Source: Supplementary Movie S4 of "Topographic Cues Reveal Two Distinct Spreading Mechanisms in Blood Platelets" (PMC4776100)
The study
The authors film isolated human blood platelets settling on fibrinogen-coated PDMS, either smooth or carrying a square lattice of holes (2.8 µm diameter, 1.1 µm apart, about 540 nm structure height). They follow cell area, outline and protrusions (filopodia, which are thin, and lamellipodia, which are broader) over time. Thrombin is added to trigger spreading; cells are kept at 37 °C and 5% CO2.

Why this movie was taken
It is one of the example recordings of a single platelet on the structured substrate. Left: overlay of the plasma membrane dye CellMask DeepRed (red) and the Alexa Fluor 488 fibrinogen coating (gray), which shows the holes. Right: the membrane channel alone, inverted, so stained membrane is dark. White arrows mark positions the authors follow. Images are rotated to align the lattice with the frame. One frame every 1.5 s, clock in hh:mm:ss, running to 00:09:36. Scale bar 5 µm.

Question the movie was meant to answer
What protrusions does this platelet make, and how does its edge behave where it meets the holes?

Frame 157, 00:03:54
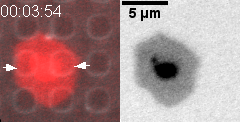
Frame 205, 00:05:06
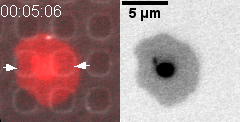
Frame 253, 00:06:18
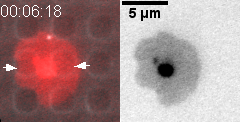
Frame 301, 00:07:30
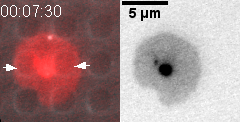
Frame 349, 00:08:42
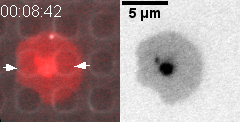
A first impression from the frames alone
Crossing of a hole is reversible: the edge repeatedly notches and refills while its ridge-borne corners largely stay put. The frames show the margin bowing in near 3:12, smooth by 3:54, notched at 4:48-5:42, scalloped at 6:18, filled or bulging at 7:30, nicked near 8:00, notched at 9:03 and nearly smooth at 9:36. Total area barely changes and the neighbouring corners move much less. From established knowledge, integrin αIIbβ3 on fibrinogen would anchor the corners. It is inference that actin push over the gap alternates with tension or contraction. The spread platelet is therefore not static: it keeps testing an unsupported edge.

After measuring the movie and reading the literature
Platelet edge wavers at a hole's far rim
In one spread platelet, the stretch of edge at the far rim of one small hole pulled back and refilled by about half a micrometre several times while its two neighbouring corners moved less, but the edge at most other holes under the same cell was no more restless than the edge on the ridges.

The decisive test for a hole effect came out against it in this cell. When every point of the platelet's edge is sorted by the lattice beneath it, edge over holes and edge on ridges fluctuate equally (53 and 53 nm), and only two of six hole stretches exceed the most mobile ridge stretch. What remains is a real event at one hole.

The platelet in movie S4 spreads over the hole on its left and then seems settled. With the lattice's drift of about 0.7 µm removed, the middle of that edge swings from 0.37 µm inward to 0.23 µm outward relative to its two corners. After an early bow it fills at frame 148, is notched at about 190-230, fills at 300, dips at 324, fills at 339 and is notched again at 363. Three thresholds agree. The corners move less, 46 and 101 nm against 194. Focus jumps overlap the last refill, yet removing such frames hardly changes the result.

The edge stands at the hole's far lip, and at least 87% of the hole stays covered. The margin wavers where it lands; the crossing is not undone.

Other movies give mixed support. On smooth PDMS none of 144 overlapping windows of one cell reaches this bow, though smaller reversals occur. In S3, on the lattice, hole-facing edge does move more than ridge-facing edge (p 0.007-0.021 band-passed, 0.06-0.11 raw, without drift correction), but its main notch is largely one-way. S1 moves a great deal but has no lattice channel.

The simplest account is local protrusion and retraction of a weakly held edge. Ordinary fluctuation that happens to fall at this hole is a serious rival, and dipping out of plane cannot be excluded in widefield. Only membrane is labelled, so anchorage, actin push and tension are untested. Holes carry fibrinogen too.

The paper reports retractions and outgrowth at holes and compensated area dips, and places hole instabilities under filopodial spreading. It says this cell finally covers the hole, while Fig. 5b prints a notched and a filled frame without comment. Fig. 2e finds regular cells like smooth ones in directional variance, in line with the null above. Platelets bridging gaps and edge cycling elsewhere are known. What is left as new is one notch-refill sequence in one cell. Edge kymographs of the paper's 16 regular platelets, sorted by the lattice, would settle it.

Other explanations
(1) Ordinary lamellipodial fluctuation that happens to fall at this hole, about 35%. For: the failed sorted test in S4; right and upper-right stretches at 57-58 nm; smooth S2 windows also turn (median 2, maximum 6 turns of at least 0.15 µm, against 6 at 180° in S4). Against: larger amplitude here than any window of the single smooth cell, and the S3 contrast.

(2) Out-of-plane dipping or lifting of the free lamella, about 15%. Imaging is widefield. The steep notch profile is against it; nothing excludes it.

(3) Focus and stage jumps as the whole cause, about 5%. They overlap the last refill (frames 366-370) and the onset of the lower-left indentation (about 237), and bow correlates with lattice sharpness at 0.47 raw, 0.14 detrended. But the notch deepens at 157-187, fills at 276-300 and reopens at 346-363, between jumps, and dropping jump frames changes the SD only from 96 to 92 nm.

(4) One-way settling: rejected for the left edge, which reverses; plausible for part of the lower corner's creep.

Percentages overlap because causes can act together.

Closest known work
Nearest: PMC4776100 (source, opened). Same: retraction and outgrowth at holes, compensated area dips. Differs: shown on other cells, discussed under filopodia-rich platelets; this cell is described as covering the hole. Left as new: one repeated notch-refill sequence in one regular-class cell.

PMC3197646 (opened, passages): platelets span gaps below about 5 µm and filopodia extend and retract over unpatterned glass; no repeated notching of a lamellipodial edge in the passages read.

PMC7511357 (opened, passages): endothelial protrusions bridging ECM gaps, with protrusion-retraction cycles by kymograph; different cell, non-adhesive gaps.

Abstract only: PMC4167701 (lamellipodial advance-retraction beside fibroblast filopodia), PMC3086868 (low adhesion, variable keratocyte edge), PMC8942371 (Rho/Rac timing of protrusion cycles).

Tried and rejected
Two drift registrations failed (locked on the burned-in arrow; stuck at grid values) and were replaced by a masked lattice fit. Polar variance was dropped for smooth versus structured because sharp corners inflate it (S2 maximum 130 nm); chord-referenced bow was used. My own earlier contrast of hole stretches against selected ridges was too selective: sorting all edge points removed it in S4, so the general hole claim is withdrawn. The lower-left indentation is not counted, as its onset overlaps a focus jump. Un-crossing of the hole was rejected. Periodicity is not claimed.

